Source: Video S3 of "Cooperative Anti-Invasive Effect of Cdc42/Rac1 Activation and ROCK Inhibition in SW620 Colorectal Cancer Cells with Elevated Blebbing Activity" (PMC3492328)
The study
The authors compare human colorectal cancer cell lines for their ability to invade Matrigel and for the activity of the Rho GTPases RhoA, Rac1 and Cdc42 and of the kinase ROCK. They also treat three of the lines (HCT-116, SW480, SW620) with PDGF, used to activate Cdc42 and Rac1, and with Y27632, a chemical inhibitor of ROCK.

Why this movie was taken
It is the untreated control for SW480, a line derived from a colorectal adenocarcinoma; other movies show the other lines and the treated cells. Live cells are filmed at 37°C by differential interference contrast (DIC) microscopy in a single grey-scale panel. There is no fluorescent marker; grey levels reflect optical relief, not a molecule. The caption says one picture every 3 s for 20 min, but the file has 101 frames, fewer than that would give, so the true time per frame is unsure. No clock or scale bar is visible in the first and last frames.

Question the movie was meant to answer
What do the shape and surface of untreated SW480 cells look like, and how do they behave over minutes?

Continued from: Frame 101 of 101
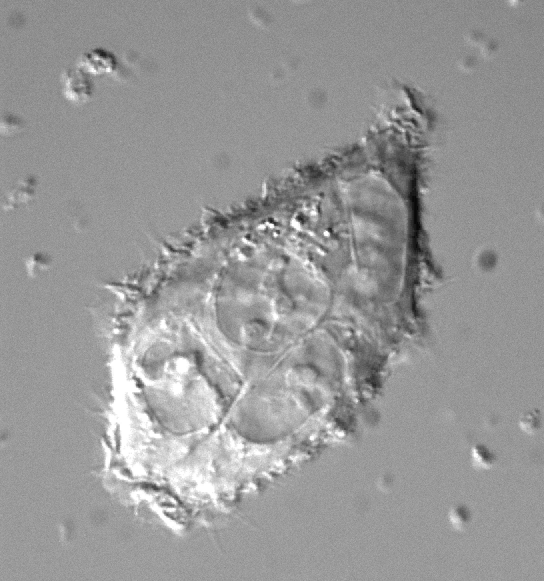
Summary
Four SW480 cells stay joined as a compact island while their free edges continually rebuild. Actin assembly, probably Rac1- and Cdc42-driven, likely pushes out sheets and spikes. Weak adhesion, retrograde flow or myosin II pulling may then fold them back. Thin sheets rise and crumple at three corners by frame 15. The lower left cell makes a lobe at frames 17–22, whose rim is folded back as a ridge by frame 26 while a new flap opens outside it. The right-hand cell repeats this at the upper tip, with a lobe at frames 56–59 that becomes a ridge by frame 61 and a pleated tuft by frame 70. The two lower cells ruffle together along their shared margin at about frames 49–53 and spread a sheet at frame 81, which curls into a loop by frame 87. Ruffles and spikes persist at frame 101. Cell contacts hold, and the island neither spreads nor migrates: its outlined area stays within about 2% of the start. Two nuclei creep slightly toward the central contact. The film spans 20 min if the frames cover the stated duration (about 12 s each), or 5 min at 3 s per frame.

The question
Untreated SW480 cells form a compact, angular island with straight contacts and a rough margin of short bristles, folded ruffles and fine, filopodium-like hairs (frames 1, 28, 101). The surface is very active: hairs change within one or two frames, and sheets rise and fold over several. No flat lamellipodium lasts (frames 81–87), and no clear bleb cycle appears, since the smooth lobes end as ridges and pleats (frames 17–28, 56–70). True blebs are easy to see in the same study's film of untreated SW620 cells, which are rounded and covered in smooth domes that come and go; elsewhere SW620 blebbing is ROCK-dependent (PMC3283740). In the film of SW480 cells treated with PDGF and Y27632, the cells have longer, thinner processes between concave edges. The movie answers clearly for shape and edge behaviour in this island, but only partly for the cell line: it shows one group at uncertain speed, tiny blebs remain possible, and DIC cannot reveal GTPase or ROCK activity.

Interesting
1. Perinuclear granules in the upper central cell look like larger, separate round vesicles by frames 59–81 than at frame 1, and one ring-like body beside the nucleus stands out from about frame 47. Ruffles could be feeding macropinosomes, but no uptake is seen, and lipid droplets or a focus change could explain this. Confidence is low. Test with fluorescent dextran, EIPA and a lipid dye.

2. Large ruffles recur at corners, while the right-hand cell's straight flank shows only bristles and short pleats until a larger sheet forms from about frame 72. Corner adhesions might concentrate actin assembly: fibroblasts on square islands, stimulated with PDGF, activate Rac and extend lamellipodia mainly at corners, and lose this bias without paxillin (PMC3237434). Tension might instead restrain the straight sides. The pattern is fairly clear, its cause here a guess. Test with paxillin and Rac1 reporters, traction microscopy, and cells on patterned islands.

3. The lower neighbour's nucleus drifts steadily toward its contact with the lower left cell, by under a tenth of its length, mostly before about frame 70, and stays there. The lower edge of the upper central cell's nucleus also advances to the central contact by about frame 81. The internal bodies of the lower neighbour's nucleus move with its outline, so a focus change alone is unlikely for that one. Cytoskeletal forces might reposition nuclei inside a stationary island. Confidence is moderate for the movement and low for the cause. Test with a nuclear label and z-stacks, with and without myosin II or microtubule inhibitors.

